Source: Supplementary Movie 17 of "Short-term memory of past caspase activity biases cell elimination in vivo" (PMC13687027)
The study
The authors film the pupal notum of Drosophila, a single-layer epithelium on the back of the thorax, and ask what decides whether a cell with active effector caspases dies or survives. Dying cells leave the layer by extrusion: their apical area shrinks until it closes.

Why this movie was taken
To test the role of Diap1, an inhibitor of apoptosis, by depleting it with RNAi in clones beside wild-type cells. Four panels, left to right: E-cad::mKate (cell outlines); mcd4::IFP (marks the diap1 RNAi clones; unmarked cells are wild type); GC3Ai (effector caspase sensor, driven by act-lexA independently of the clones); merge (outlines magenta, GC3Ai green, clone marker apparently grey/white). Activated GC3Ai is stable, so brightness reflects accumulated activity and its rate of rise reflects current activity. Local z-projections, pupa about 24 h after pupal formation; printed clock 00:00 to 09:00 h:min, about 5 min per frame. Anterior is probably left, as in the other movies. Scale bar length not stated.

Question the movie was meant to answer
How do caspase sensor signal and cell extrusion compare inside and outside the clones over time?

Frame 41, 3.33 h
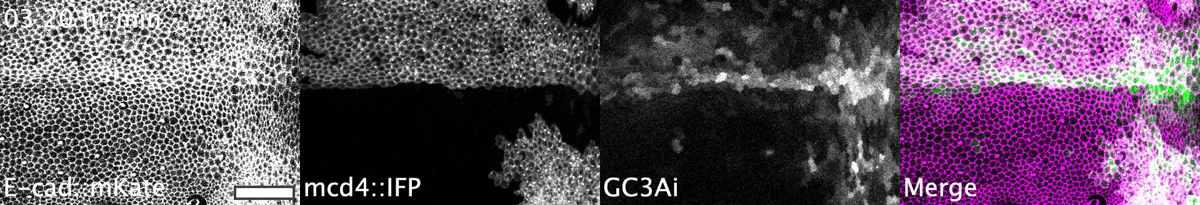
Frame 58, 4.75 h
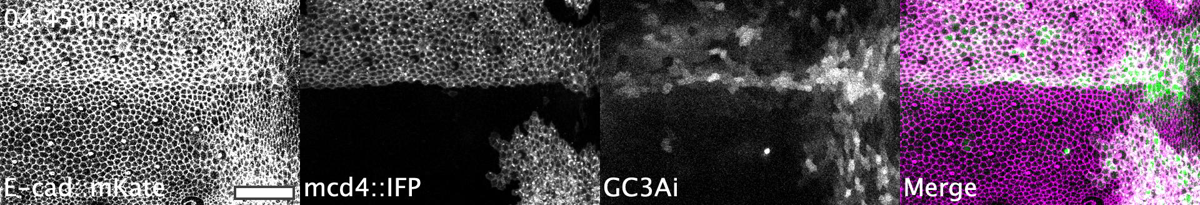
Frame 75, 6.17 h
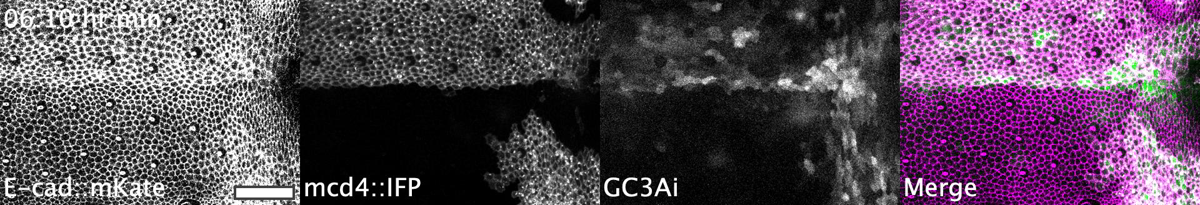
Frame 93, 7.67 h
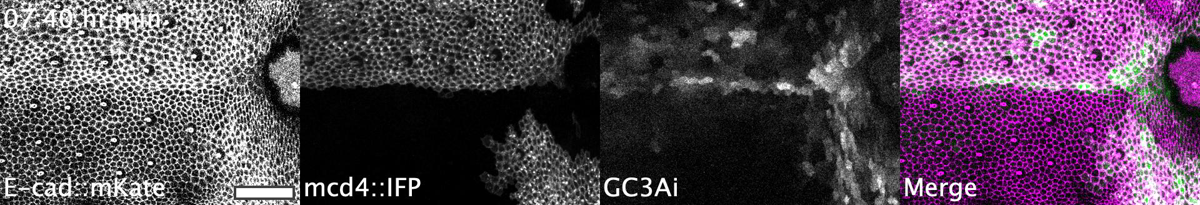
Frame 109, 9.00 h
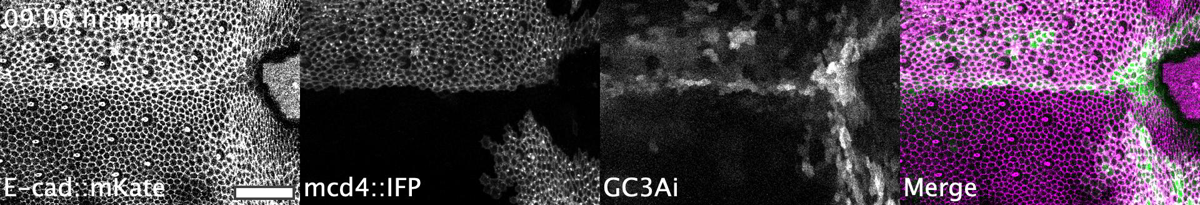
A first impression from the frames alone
A cluster of mutant cells activates caspases for about two hours, then stops and survives. Seen: the group brightens from about 2.5 h to 4.75 h, then stays level to 9 h with continuous junctions, while nearby cells of the same genotype stay dim. Established: a plateau of a stable sensor implies little further net activation. Inference: even with Diap1 lowered, something seems to start and stop activation locally, such as shared lineage, an ERK or mechanical cue, residual Diap1 or another brake. The self-limited time course is the notable part, since loss of the main inhibitor might be expected to give runaway activation.

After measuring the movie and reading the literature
Seven neighbouring cells brighten, then level off alive
In fly skin with a weakened brake on cell death, one group of seven touching cells raised a death-enzyme signal over about two hours, then levelled off and stayed in the tissue for nearly four more hours.

What cannot be decided comes first. Nothing here measures Diap1, ERK or total sensor in these cells, and early tracking is too weak to find divisions. The cause of the behaviour is therefore untested.

What is seen is clear but small: one cluster, in one pupa. Tracked on the clone membrane channel and measured cell by cell, seven of seven touching cells sit at background until about 2.5 h, rise with a mean midpoint of 3.81 h, and level off near 5.2 h. The group slope falls from 50 units per hour to zero within error. By eye, all seven still have complete outlines at 8.8 h. The signal fills epithelial outlines and is hardly clipped, so display saturation and a deep structure are unlikely.

Several measurements soften the first reading. Nearby cells of the same genotype are not silent: the dim ring rises from 28 to 44, and four further cells brighten 0.7-1 h later. Two of the seven do not fade afterwards and one keeps rising; the other five fade at about 4% per hour, like other labelled cells. Midpoints agree within 16 minutes, but the cells were chosen by brightness, light can spread between such small cells, and no chance comparison was made.

The likeliest biology is ordinary. The authors say that this RNAi regime is hypomorphic-like: clone cells survive but activate caspases more often, even ectopically. They also write that many notum cells activate effector caspases transiently without dying. Runaway activation was thus not to be expected. I could not securely reproduce the pattern in wild type: a patch in Movie 1 looks alike, but its rise falls where tracking is poor. The main rival is that each cell used up its sensor; sharing timing while differing in final brightness fits that too, and my attempt to find a sensor ceiling failed.

The source paper shows the cluster. Supplementary Fig. 6G includes it, and the legend points to ectopic activation at top left. Fig. S6H concerns dying cells only. In the passages I read, the time course is not described. The main figures and the other supplementary figures were not viewed. What is left as new is one kinetic example of sublethal activation already noted by the authors. A constitutive cytoplasmic marker beside GC3Ai, lineage marking and an ERK reporter would decide whether activity really stops and what, if anything, makes neighbours act together.

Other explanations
1. Each cell used up its sensor pool, so activity continues unseen. For: amplitudes differ 1.7-fold while timing is shared, which expression-limited plateaus would also give. Against: 7 of 7 cells remain for nearly 4 h without extrusion; one still rises. Display clipping is negligible, but that does not test the sensor pool. My in-movie ceiling test failed. About 25%.
2. Shared lineage or a local cue sets the group (a refinement of the main explanation, not exclusive). For: contiguity and midpoints within 16 min. Against: four nearby cells follow 0.7-1 h later, so the group is not sharply bounded; no null for synchrony was run, cells were picked by brightness, and light spread may help. Untested.
3. Structure beneath the layer or focus change. Against: the signal matches polygonal epithelial outlines for 4-5 h. About 3%.
4. Gain drift. Against: the midline box stays at 52-59 until a late fall to 48. Under 2%.

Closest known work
Nearest opened: PMC13687027 (source, passages): the same cluster as a still, ectopic activation in the clones noted, and transient activation with survival described in general. Left as new: only the time course of this one cluster (7 cells, about 2 h rise, then level).
PMC9233712 (opened, passages): says caspase activation in the notum does not always lead to extrusion; no Diap1 depletion in the passages read.
PMC4865370 (CasExpress, opened, passages): widespread survival of caspase-3 activation in fly tissues, by a heritable reporter, not live kinetics; no Diap1 knockdown in the passages read.
PMC11578588 (abstract only): emc loss lowers diap1 expression with non-apoptotic caspase effects in the eye.
The ERK-pulse study cited by the source as ref. 40 was not found by search and not opened.

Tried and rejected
Tested and rejected: display clipping, gain drift, a deep structure. Failed or inconclusive: the sensor ceiling from a dying wild-type cell (the search locked onto the box edge); the Movie 1 search (warp correlation 0.16-0.28 at the ends); the wild-type box in the main movie, whose mean (14-19) is too diluted to exclude a cluster of this size, so wild-type darkness rests on eye inspection of the supplied frames. Not done: lineage backtracking, a null for synchrony, cell areas. A first script failed for a missing library.

